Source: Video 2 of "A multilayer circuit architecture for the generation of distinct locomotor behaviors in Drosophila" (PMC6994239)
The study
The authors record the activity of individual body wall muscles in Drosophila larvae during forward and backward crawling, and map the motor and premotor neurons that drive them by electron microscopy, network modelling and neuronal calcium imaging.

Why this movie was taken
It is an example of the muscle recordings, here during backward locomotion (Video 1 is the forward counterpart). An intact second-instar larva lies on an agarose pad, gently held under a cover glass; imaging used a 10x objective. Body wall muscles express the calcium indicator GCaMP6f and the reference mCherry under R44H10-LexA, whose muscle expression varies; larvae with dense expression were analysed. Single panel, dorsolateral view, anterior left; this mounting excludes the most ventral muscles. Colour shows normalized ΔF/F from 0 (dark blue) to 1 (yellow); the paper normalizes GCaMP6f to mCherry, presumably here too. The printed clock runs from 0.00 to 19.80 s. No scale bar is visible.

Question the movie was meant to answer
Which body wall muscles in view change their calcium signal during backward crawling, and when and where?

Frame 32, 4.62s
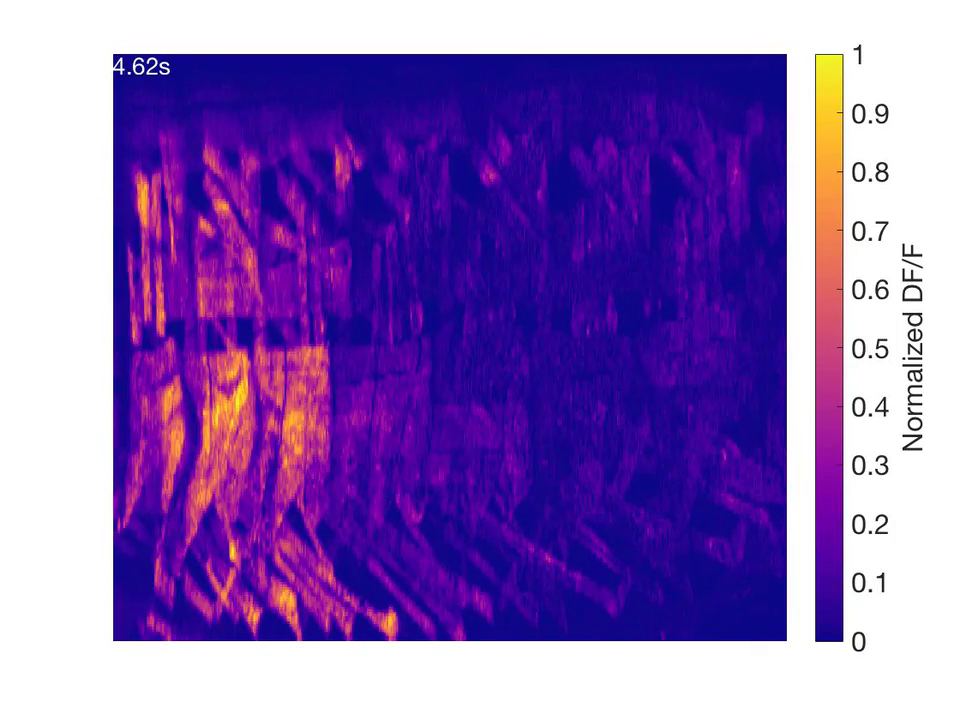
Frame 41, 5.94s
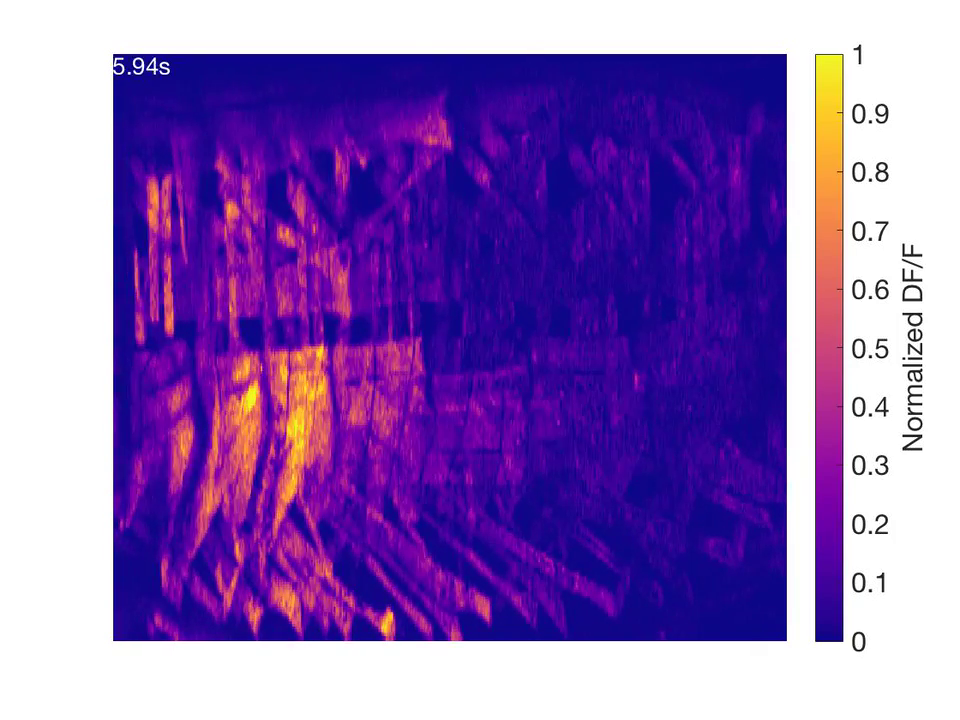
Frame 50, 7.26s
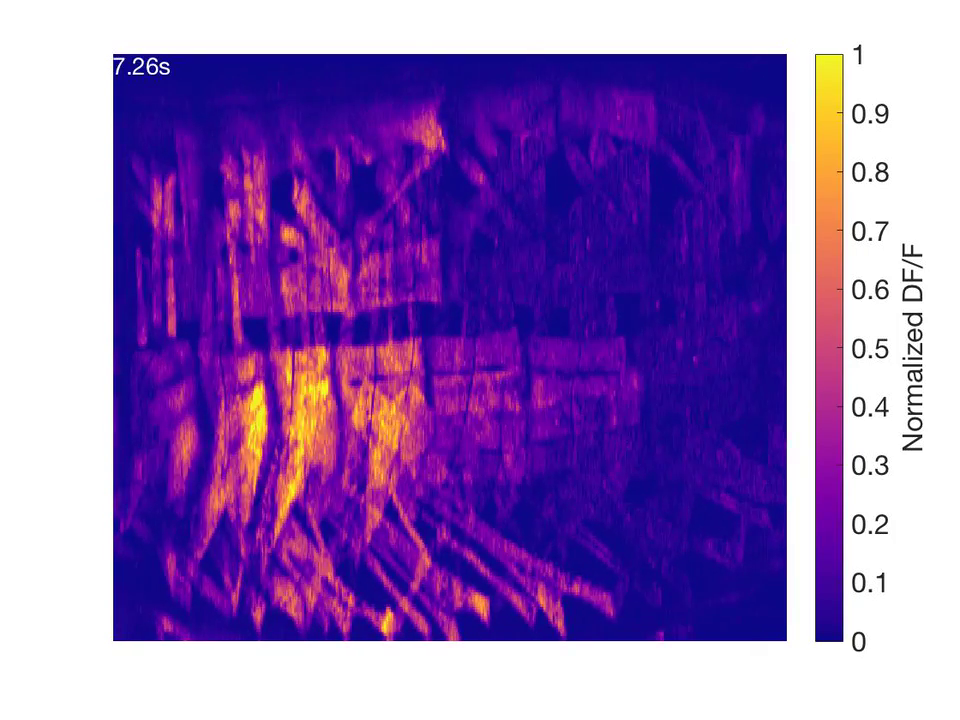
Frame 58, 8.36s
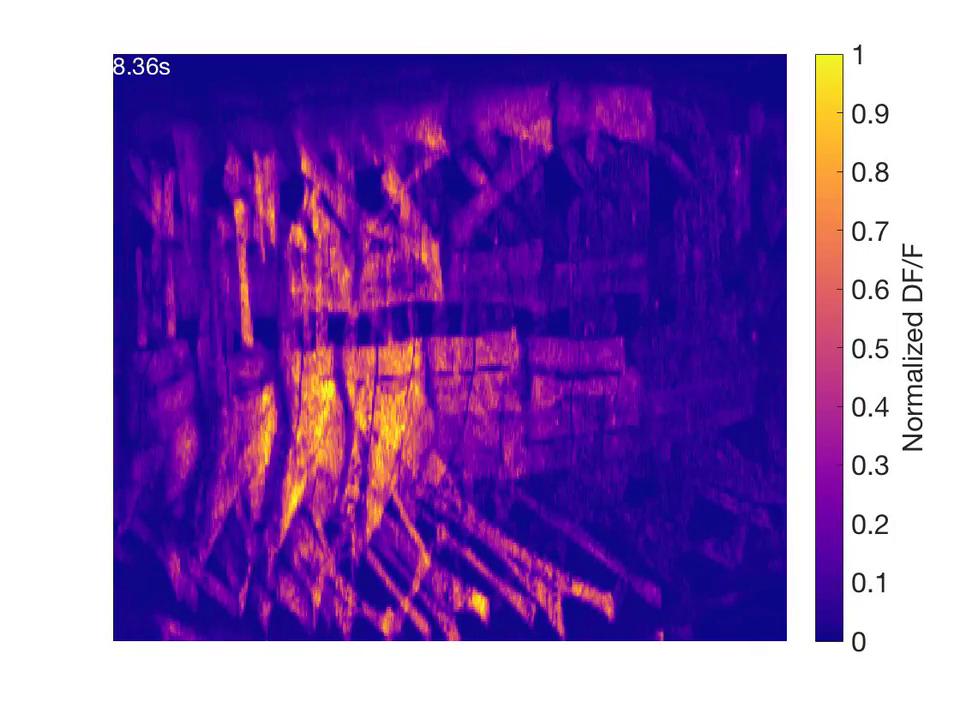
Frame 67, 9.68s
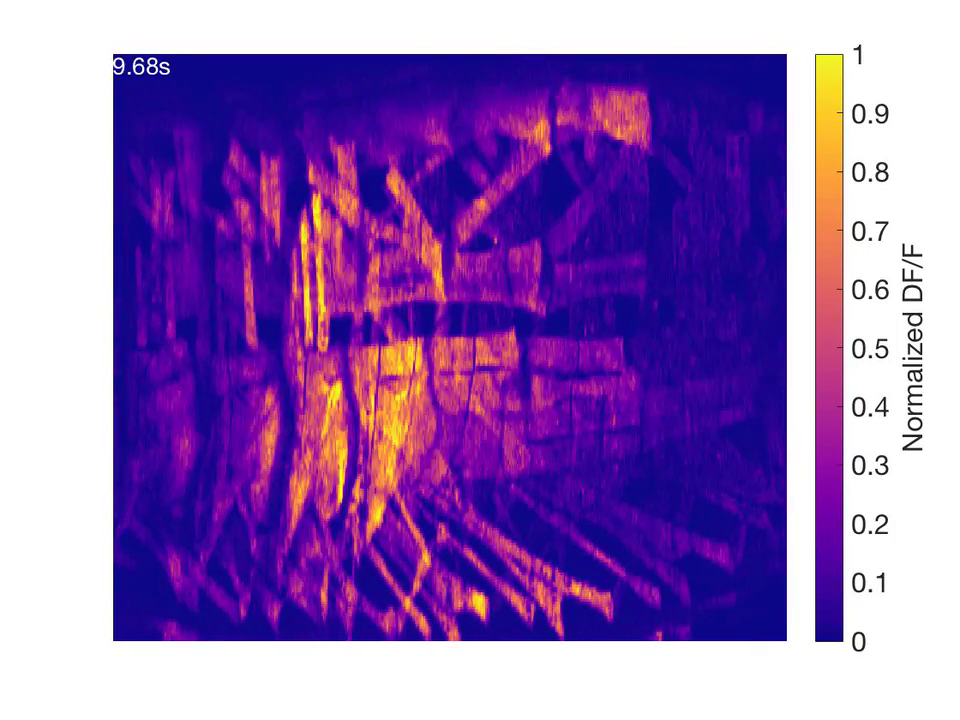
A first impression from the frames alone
Weak early longitudinal drive seems organised by muscle position across segments rather than one whole segment at a time. Seen: in the fifth segment, longitudinals away from the gap rise faintly by frames 31-39, while the strip beside the gap is still dim. The gap-side strips of segments 5 and 6 then appear almost together (frames 43-47). Longitudinals across the gap become clear in both segments only around frames 55-58. Corresponding muscles in neighbouring segments therefore start closer together than different longitudinals within one segment, well before either segment contracts strongly. Known: premotor neurons can contact motor neurons in more than one segment. Inference: a weak, muscle-type-specific intersegmental input may prime the same muscle in two or three segments, with a later segment-local input driving contraction. The notes describe early drive and uneven rises but not this two-axis order. Overlap of muscles, unequal expression and a colour scale that hides small early rises could mimic it.

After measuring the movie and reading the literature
Two muscles weakly pair across segments, once
In one backward-crawling wave of a fly larva, four of twenty same-muscle comparisons showed neighbouring segments starting to glow weakly within half a second of each other, too few to show that early activity is organised muscle by muscle.

The claimed rule did not pass. In 20 comparisons of the same longitudinal muscle in neighbouring segments, four began within half a second of each other at a low threshold, one at a moderate threshold and none at half-maximum. Shuffling muscle names within segments gave lags that were not reliably longer (lowest p 0.09 over seven thresholds). Repeating the test over other backward waves, correcting for raw mCherry and searching the connectome could not be done here.

What was seen is narrower. A backward wave passes from head to tail. I decoded the colours with the movie's scale and traced muscles 4, 12, 13, 6 and 7, identified by position. In the fifth visible segment muscle 6 rises at 4.15 s, 13 at 5.8 s, 12 at 6.2 s and 4 at 7.9 s, the order that the first reader described. Muscle 12 of segments five and six starts within about 0.1 s at low threshold, and muscle 13 is 0.5 s apart. By half-maximum muscle 12 is 2.4 s apart.

These cases do not generalise. Muscle 12 is synchronous at one of four boundaries; its other lags are 1.7, 1.9 and 5.6 s. Muscle 4 of segments five and six differs by 1.3 s. Median lags across segments were shorter than those within a segment at two of seven thresholds in segments four to six, at none of seven in segments three to seven, and at none of five in the forward movie.

The rises come in steps, and steps in the same muscle of adjacent segments coincide (0.38, against 0.17 for different muscles). The excess passes its shift test in seven of nine settings, but not at the boundary where muscle 12 is synchronous. Row controls of 0.15-0.19 and a quiet baseline of 0.16 show that part is an image effect.

The source paper shows the bands but plots timing within aligned segment cycles; the supplement opened for this check also shows no cross-segment lag. It describes premotor neurons reaching neighbouring segments, so a shared input is possible, but no cause was tested here. Overlapping contraction of neighbouring segments is known, as is synchrony of one muscle type across segments.

The plain reading is a travelling wave with uneven weak recruitment ahead of strong activation. What is left is one segment pair in one wave, worth checking only if the authors' 14 backward waves are reopened.

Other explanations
1. Muscle-type-specific weak input priming two or three segments (first reader): about 0.1. For: m12 and m13 at 5-6, m6/7 at 4-5, step sharing. Against: 4 of 20; shuffle p at least 0.09; no muscle starts together in all three of segs 4, 5 and 6; step excess absent at 5-6; forward movie negative.
2. A segment-pair effect (segs 5 and 6 briefly recruited together in several muscles): about 0.1. For: m12, m13 and dorsal strip at the same boundary. Against: m6/7 lag 2.3-5.3 s there.
3. Muscle overlap, scattered light or movement: main cause of the m12 result about 0.03; could distort weak m6/m7 lags in seg 6, which move from 6.4 s to 9.6 s (m6) with threshold.
4. Row-wise or frame-wise brightness artefact: about 0.02 for onsets, but it may explain up to half of the step correlation (row controls 0.15-0.19; seg 7 correlates 0.57 at tiny amplitude). Against: decaying segs 2-3 and ventral obliques do not follow the m12 steps (0.06, -0.26, -0.23).
5. Expression and display scaling: a fraction-of-maximum threshold keeps m12 at 10% and 25% (0.0 and 0.4 s), not at 50%. Raw GCaMP6f and mCherry are not available.

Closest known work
Nearest: PMC6994239 (source; passages and Figs 1-3, 8 opened): same movie, within-segment recruitment groups. Left over: per-muscle lags between segments in one wave.
PMC3616270 (opened in passages): neighbouring segments contract at once, lag 0.087 of wave duration; no muscle resolution.
PMC4637366 (opened in passages): linear segmental delay A1-A7; synchronous distal segments at wave start; whole-segment signals.
PMC10409504 (opened in passages): transverse muscles contract synchronously across segments between waves, longitudinals sequential during them. Same kind of one-muscle synchrony, other muscle and phase.
PMC6572865 (opened in passages): intersegmental feedback linking transverse muscles to longitudinals of the next segment.
PMC4980426 (opened in passages): longitudinal then transverse order within segments.
PMC4965782 (opened in passages): sequential segment-local premotor excitation.
PMC4829418, PMC13615696, PMC12088524: search results only, not opened.

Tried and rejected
Hinge-fit onsets were affected by slow baseline drift and replaced with threshold crossings over a local baseline. My earlier wording that the rule held 'at the faintest thresholds' was too generous: 5 sd is also faint and goes the other way. My wording that half-maximum delays are 'similar' was narrowed to their range, 1.25-3.67 s. A label-shuffle test was added and was negative. Shared pulses as proof of common drive were rejected because of the row controls, the quiet baseline and the missing excess at 5-6. Not possible here: other backward waves, raw mCherry correction, connectome test.

